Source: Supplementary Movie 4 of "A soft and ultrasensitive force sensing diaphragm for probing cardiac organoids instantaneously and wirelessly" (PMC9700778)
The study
The authors build a soft culture well whose floor is a thin PDMS diaphragm carrying a nanocracked platinum film. Its electrical resistance changes when it is strained. They use it to measure the contraction of human cardiac organoids made from iPSC-derived cardiomyocytes and endothelial cells.

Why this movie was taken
It is one of several recordings of organoids on the diaphragm sensor, made with a digital microscope while the sensor recorded force, so that optical and electrical readouts could be compared. The set-up was designed to work inside an incubator. No drug or electrical stimulation is mentioned for this recording. There is a single panel, with no fluorescent marker described; the colours are those of the camera image. The frames carry no labels, clock or scale bar, and frame interval and scale are not stated. The paper does not say which parts of this view are organoid, platinum film or other parts of the device.

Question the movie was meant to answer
What movement, if any, can be seen by eye, where is it, and how do its size, timing and regularity vary over the recording?

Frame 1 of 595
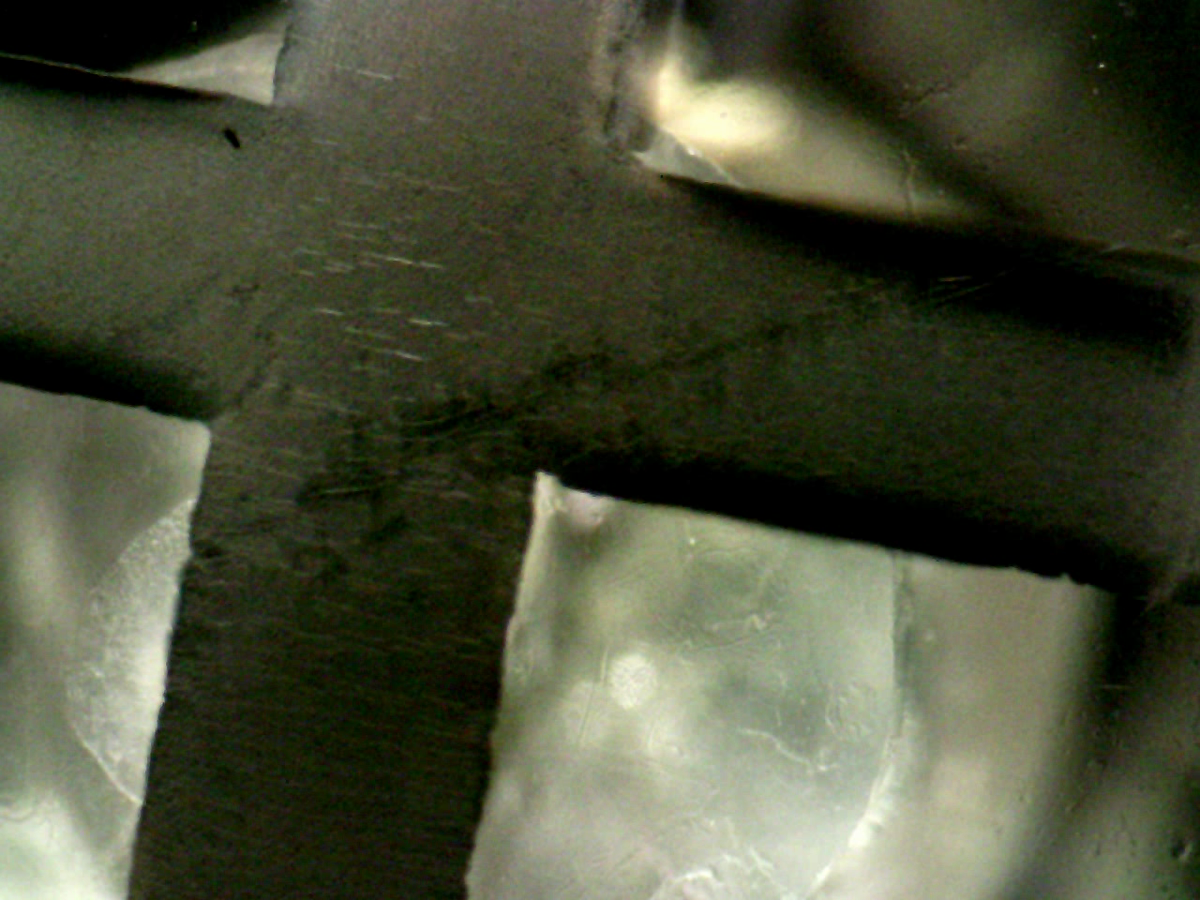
The system is a human cardiac organoid resting on a soft floor that it can deform. In tissue like this, iPSC-derived cardiomyocytes generally beat on their own: depolarisation lets calcium in, the sarcoplasmic reticulum releases more, and myosin pulls on actin until calcium is pumped away. Gap junctions spread each action potential, so the cells shorten almost together, while endothelial cells add support and paracrine signals rather than force. Each contraction should tug on the PDMS diaphragm, opening nanocracks in its platinum film and raising its resistance. With no drug or pacing mentioned, the recording probes spontaneous beating: whether it is visible, where, and how regular it is.

The dark crossing bands are probably the patterned platinum, since they have straight edges and carry fine, parallel bright lines that may be light passing through cracks. The tissue is less certain. The finely granular mass with a curved border, partly hidden behind a band in the lower left opening, is a good candidate for packed cells; the pale, wrinkled material in the neighbouring opening could be tissue, matrix or bare polymer. A single frame cannot show whether the cardiomyocytes are contracted or relaxed, so this view serves only as the reference position for later movement.

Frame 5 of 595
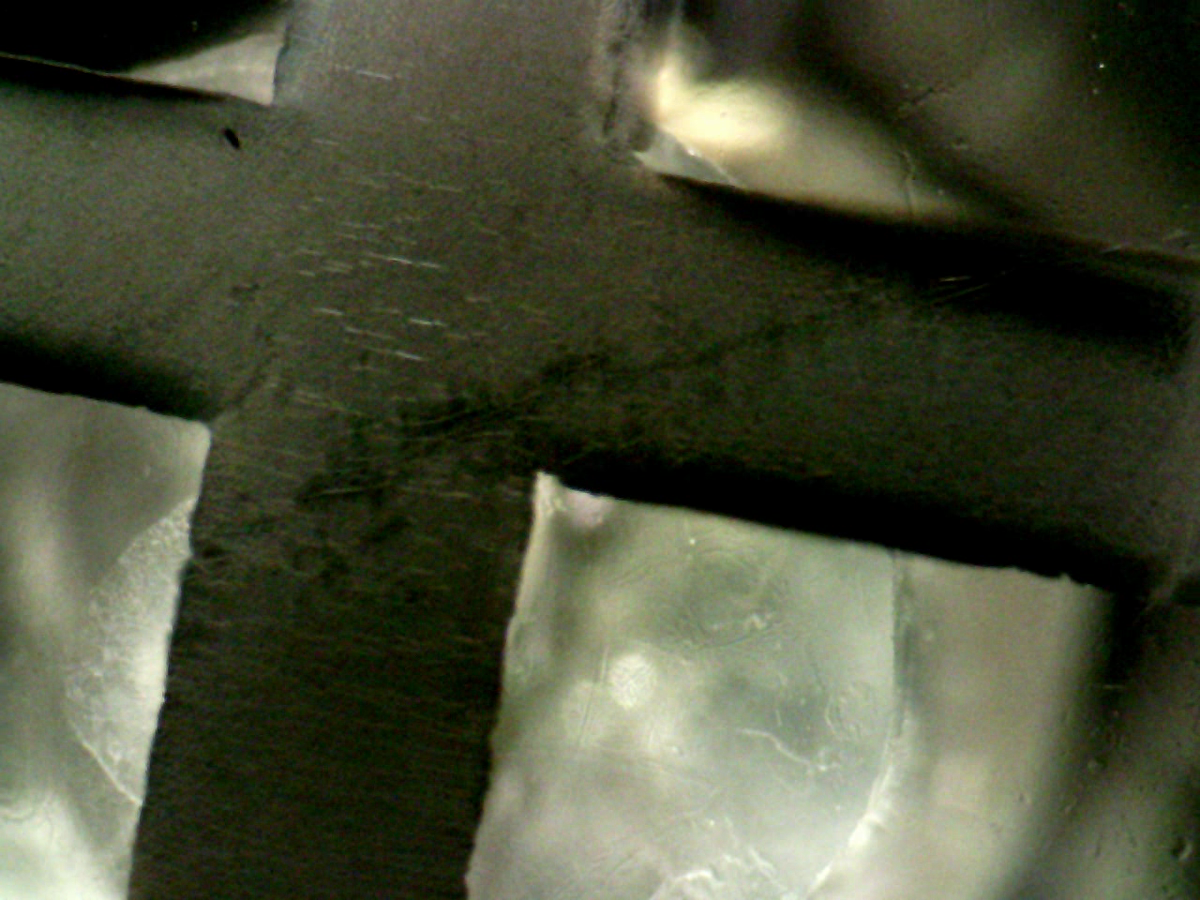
The organoid is probably letting go of a contraction that was already under way when the recording began. The middle of the granular mass slides back out from the edge of the dark band between frames 3 and 4, by about 2% of the mass's visible width, while its upper tip and the dark mark on the band stay put. A drifting stage would have carried all of these together, so the movement belongs to the material itself and makes the granular mass a strong candidate for beating muscle. Frames 2 and 3 are identical, as are 4 and 5, so the apparent hold at frame 5 is a repeated image and not sustained tension.

The shading in the pale openings shifts at the same moment, and the dark band above the mass dims by a few percent. A layer that tilts or flattens as the pull is released would redirect light in this way. In cardiomyocytes generally, such release follows as calcium is pumped back into the sarcoplasmic reticulum and cross-bridges detach. One release alone does not yet establish a rhythm.

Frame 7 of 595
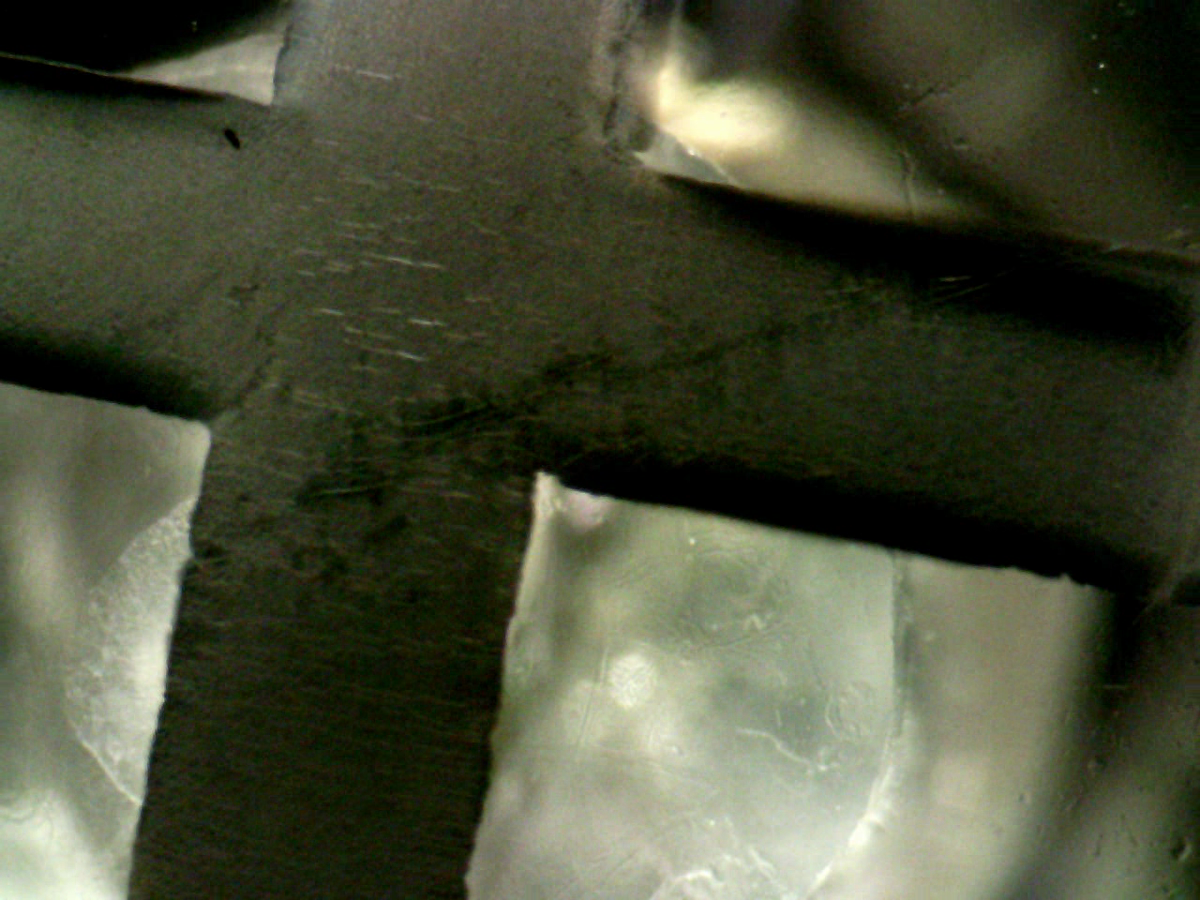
The organoid keeps relaxing. The middle of the granular mass creeps further out from the dark band and by frame 7 has covered most of the way from its frame-3 position, while the upper tip of its border stays where it was. The dark band beside it goes on dimming, and the bright spot in the neighbouring opening drifts slightly in step. Each of these steps is a small fraction of the mass's width, so they are easy to miss between single frames.

The movement slows as it nears its end, as expected when cardiomyocytes lose their last cross-bridges while calcium is cleared and stretched matrix and diaphragm recoil. That gradual slowing, in the tissue and the overlying band together, fits muscle relaxation better than random flicker. Whether the mass now rests, and for how long, is not yet visible.

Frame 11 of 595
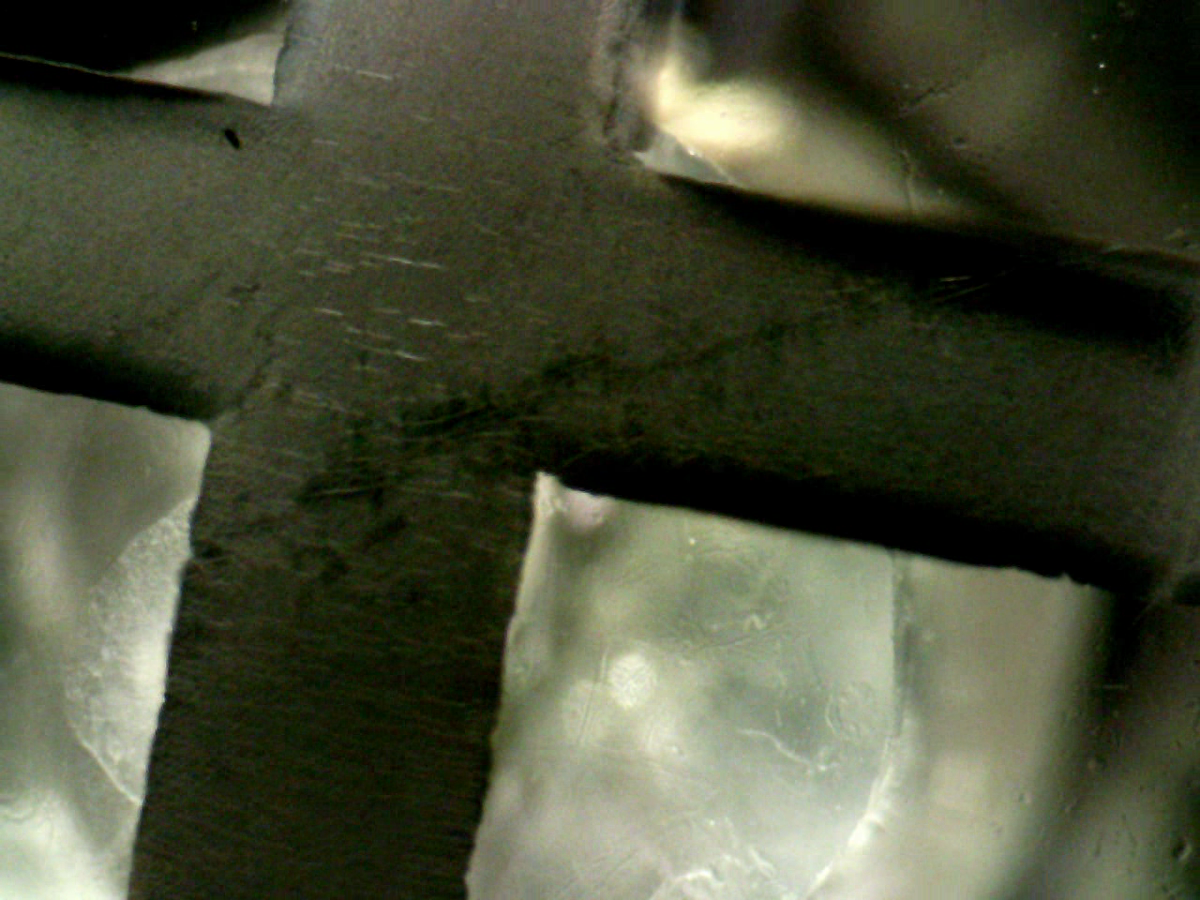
The organoid has finished relaxing and now rests between contractions. The granular mass makes its last small outward movement around frames 7 to 9 and then holds still to frame 11; the neighbouring bright spot is back at a steady position and the dark band has settled at its dimmer level. The shading shift at the start has therefore resolved as the falling half of one contraction.

During such a pause, cardiomyocytes generally keep cytosolic calcium low, while pacemaker currents carry the membrane slowly back toward threshold; neither is reported by these images. The rest position gives the length against which a new contraction can be measured. The bright lines in the band keep their spacing, but nanocracks would be too narrow to resolve here, so that stillness says little about strain in the film.

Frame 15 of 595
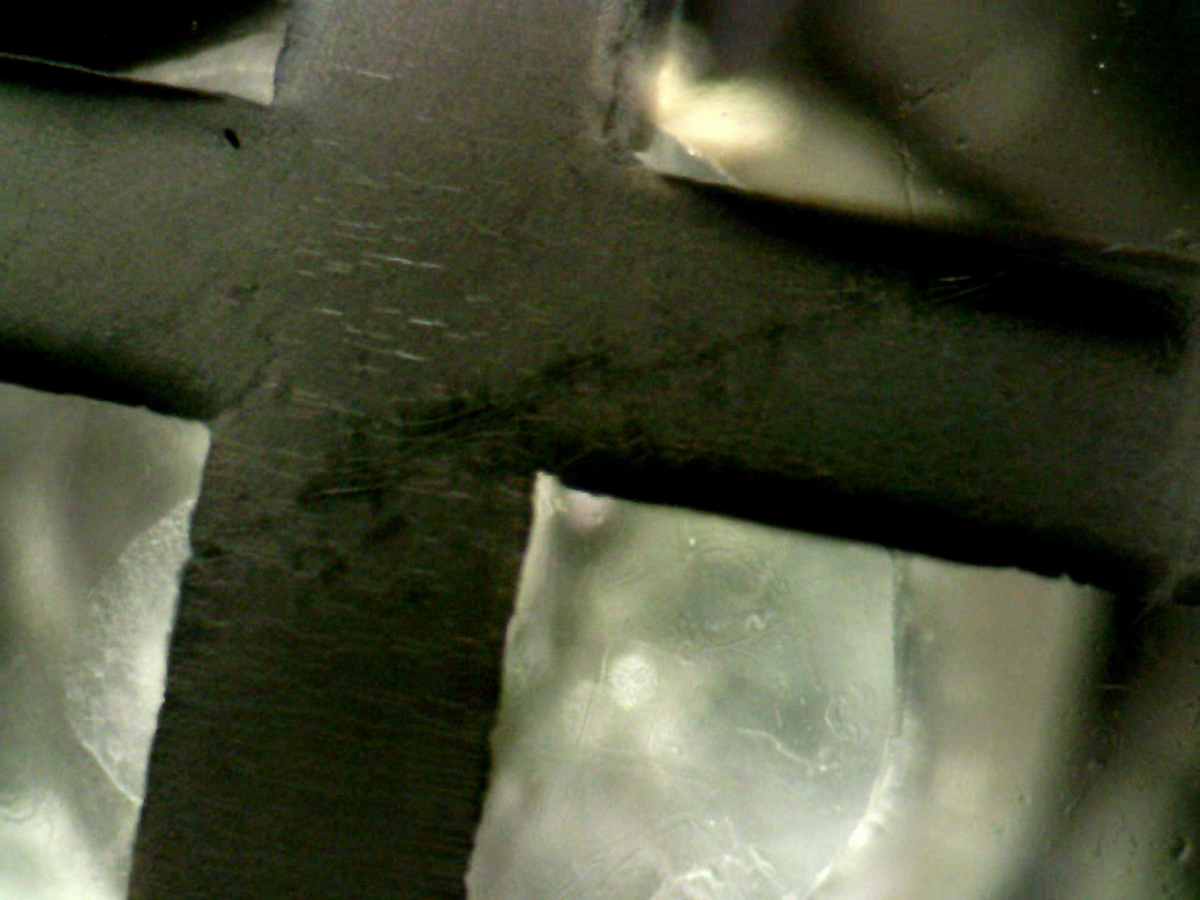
The organoid contracts. After resting through frame 13, the middle of the granular mass moves toward and slightly under the edge of the dark band in frames 14 and 15, by about 3% of its visible width, while its upper tip hardly moves. The dark band above brightens by about 5% at the same time and the bright spot in the neighbouring opening shifts by half a pixel. The pull probably points toward the bulk of an organoid hidden behind the band, since tissue shortening draws its free surface inward.

This upstroke takes about two frames, against about six for the preceding relaxation. That asymmetry is typical of cardiac muscle: an action potential spreads through gap junctions and triggers calcium release almost at once, whereas calcium removal and cross-bridge detachment are slower. The brightening suggests that the band or the film on it tilts or bends as the tissue pulls, although brightness does not measure strain. With a contraction following a relaxation and a pause, beating is now the best explanation.

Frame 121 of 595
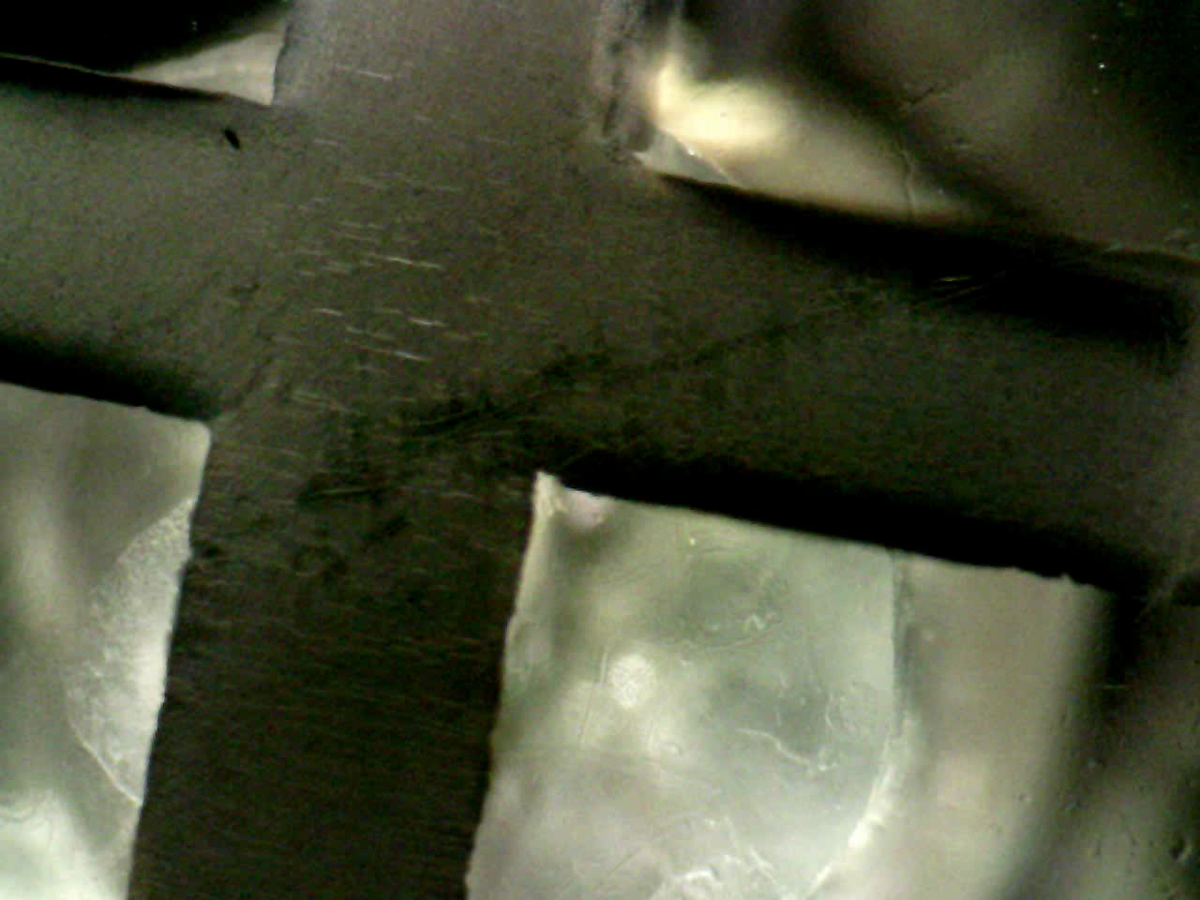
The organoid is beating rhythmically. In frames 107 to 121 the granular mass goes through a whole cycle: it is drawn toward the dark band to a peak near frames 109 and 110, slides back by about frame 114, rests for about five frames, and starts the next contraction at frames 120 and 121. Since frame 15 a contraction has begun every 13 or 14 frames, with none missed, and the excursion has stayed close to 3% of the visible width.

An even rhythm with one movement per cycle across the visible mass implies that its cardiomyocytes are electrically coupled and follow one dominant pacemaker region, with gap junctions recruiting the rest. No stimulus is mentioned for this recording, so the beat is probably spontaneous, though the images could not reveal hidden pacing. A lighting flicker or compression cycle would not carry tissue texture sideways while its upper tip and nearby marks on the band stay put.

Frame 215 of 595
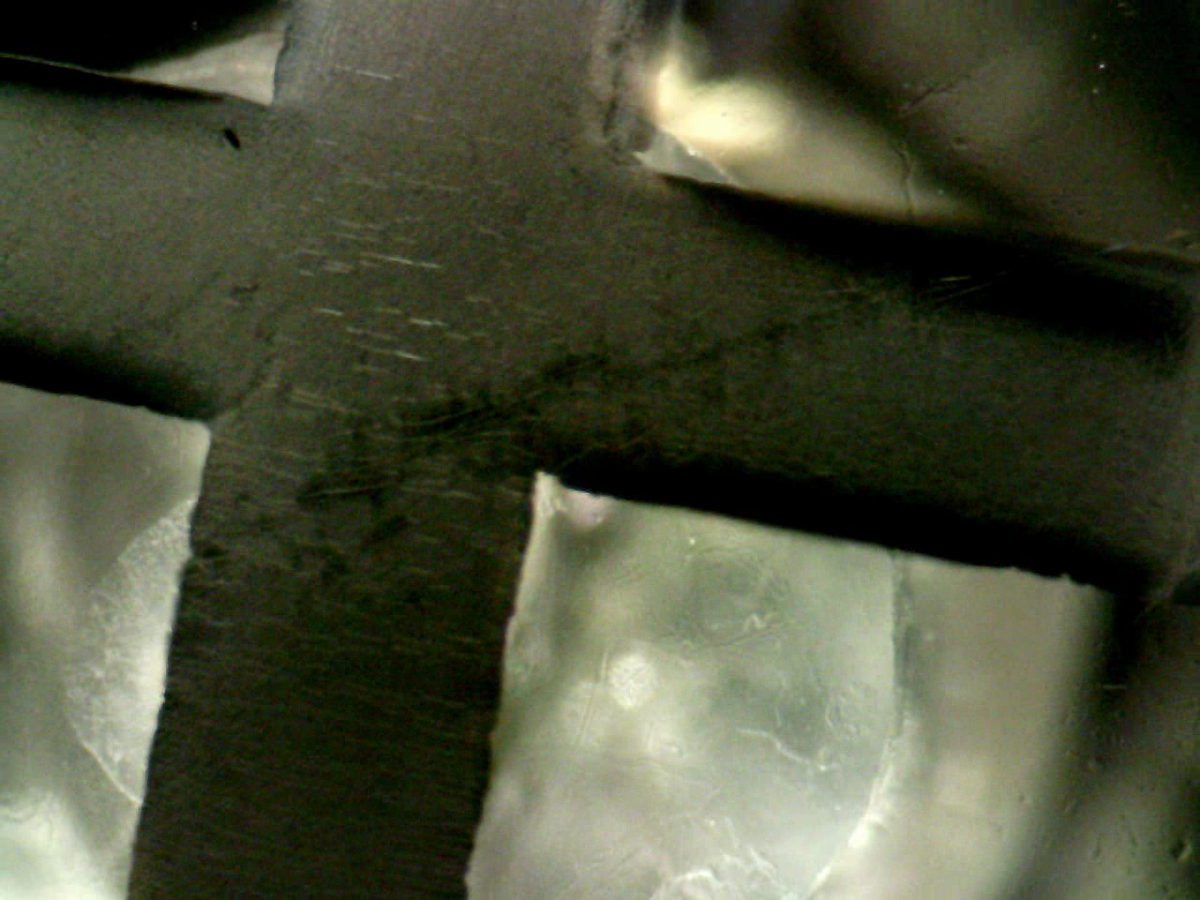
The organoid keeps its rhythm and its attachment. It contracts at frames 201 to 204, relaxes by about frame 209, rests to frame 213 and contracts again at frames 214 and 215, so the spacing is still about 13 frames. After each beat the granular mass returns to the same resting position as about a hundred frames earlier, without contracture, slow compaction or peeling.

The movement is uneven within the mass, and this says something about its anchoring. The middle, next to the dark band, travels farthest; the upper tip barely moves and the lower border moves only about a tenth as far. The ends of this visible margin are therefore probably held by their support or by tissue that does not shorten along the view, while the free middle is drawn toward the hidden interior. Held ends would carry the cardiomyocytes' tension into the surroundings, as a force sensor requires, but these images show displacement and not force.

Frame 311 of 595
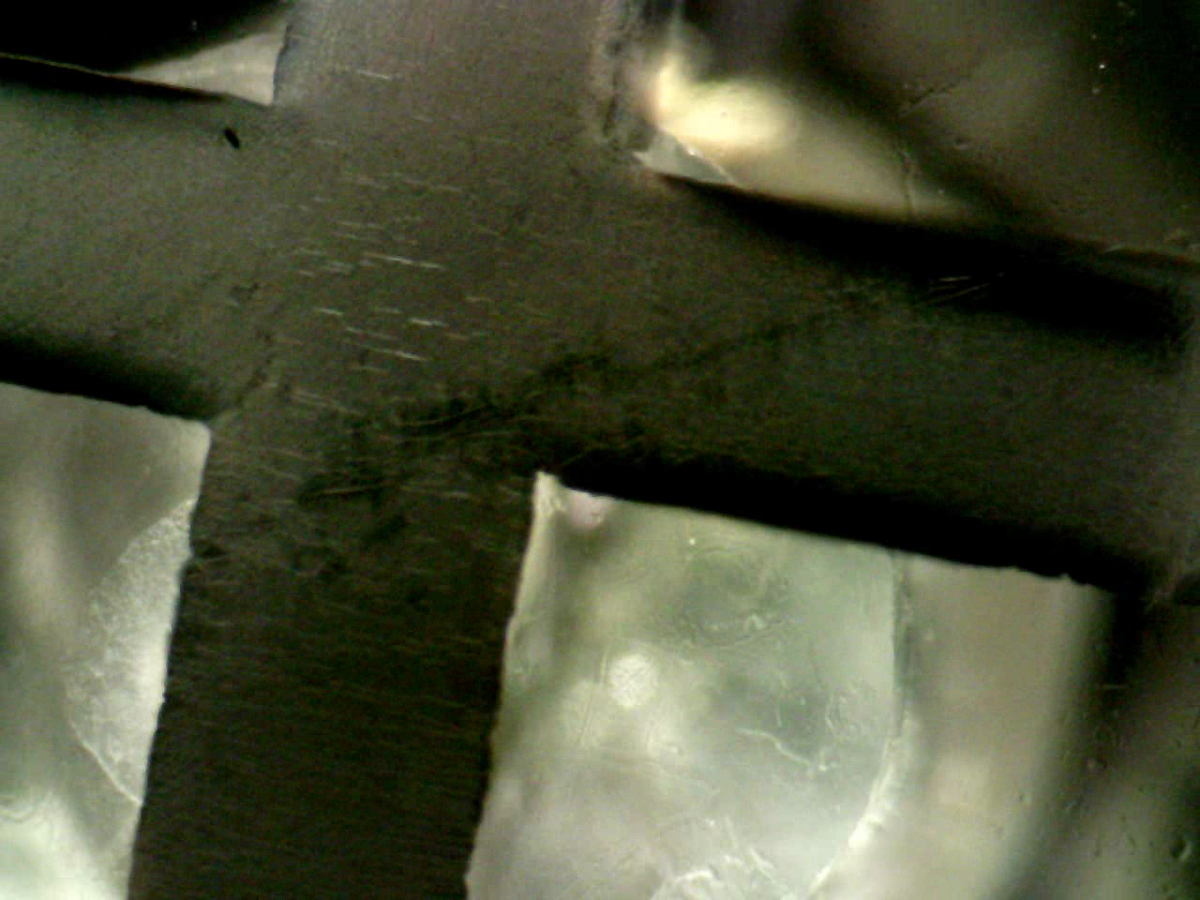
The organoid relaxes from one beat, rests and starts the next, still on the same rhythm just past the middle of the recording. The granular mass is at full contraction in frame 297, is back at rest by about frame 301, holds for about six frames, and is drawn toward the dark band again from frame 307, peaking near 309. By frame 311 it has just begun to yield.

Each beat rises in two to three frames, holds for about three and falls over four to five, leaving a real pause before the next. Complete return to the same position means that relaxation finishes in time: calcium is probably cleared and cross-bridges released well before the next action potential, so tension does not build up from beat to beat. If clearance were failing, as it can at high rates, the resting position should creep toward the contracted one, and it does not. Calcium itself is not imaged here.

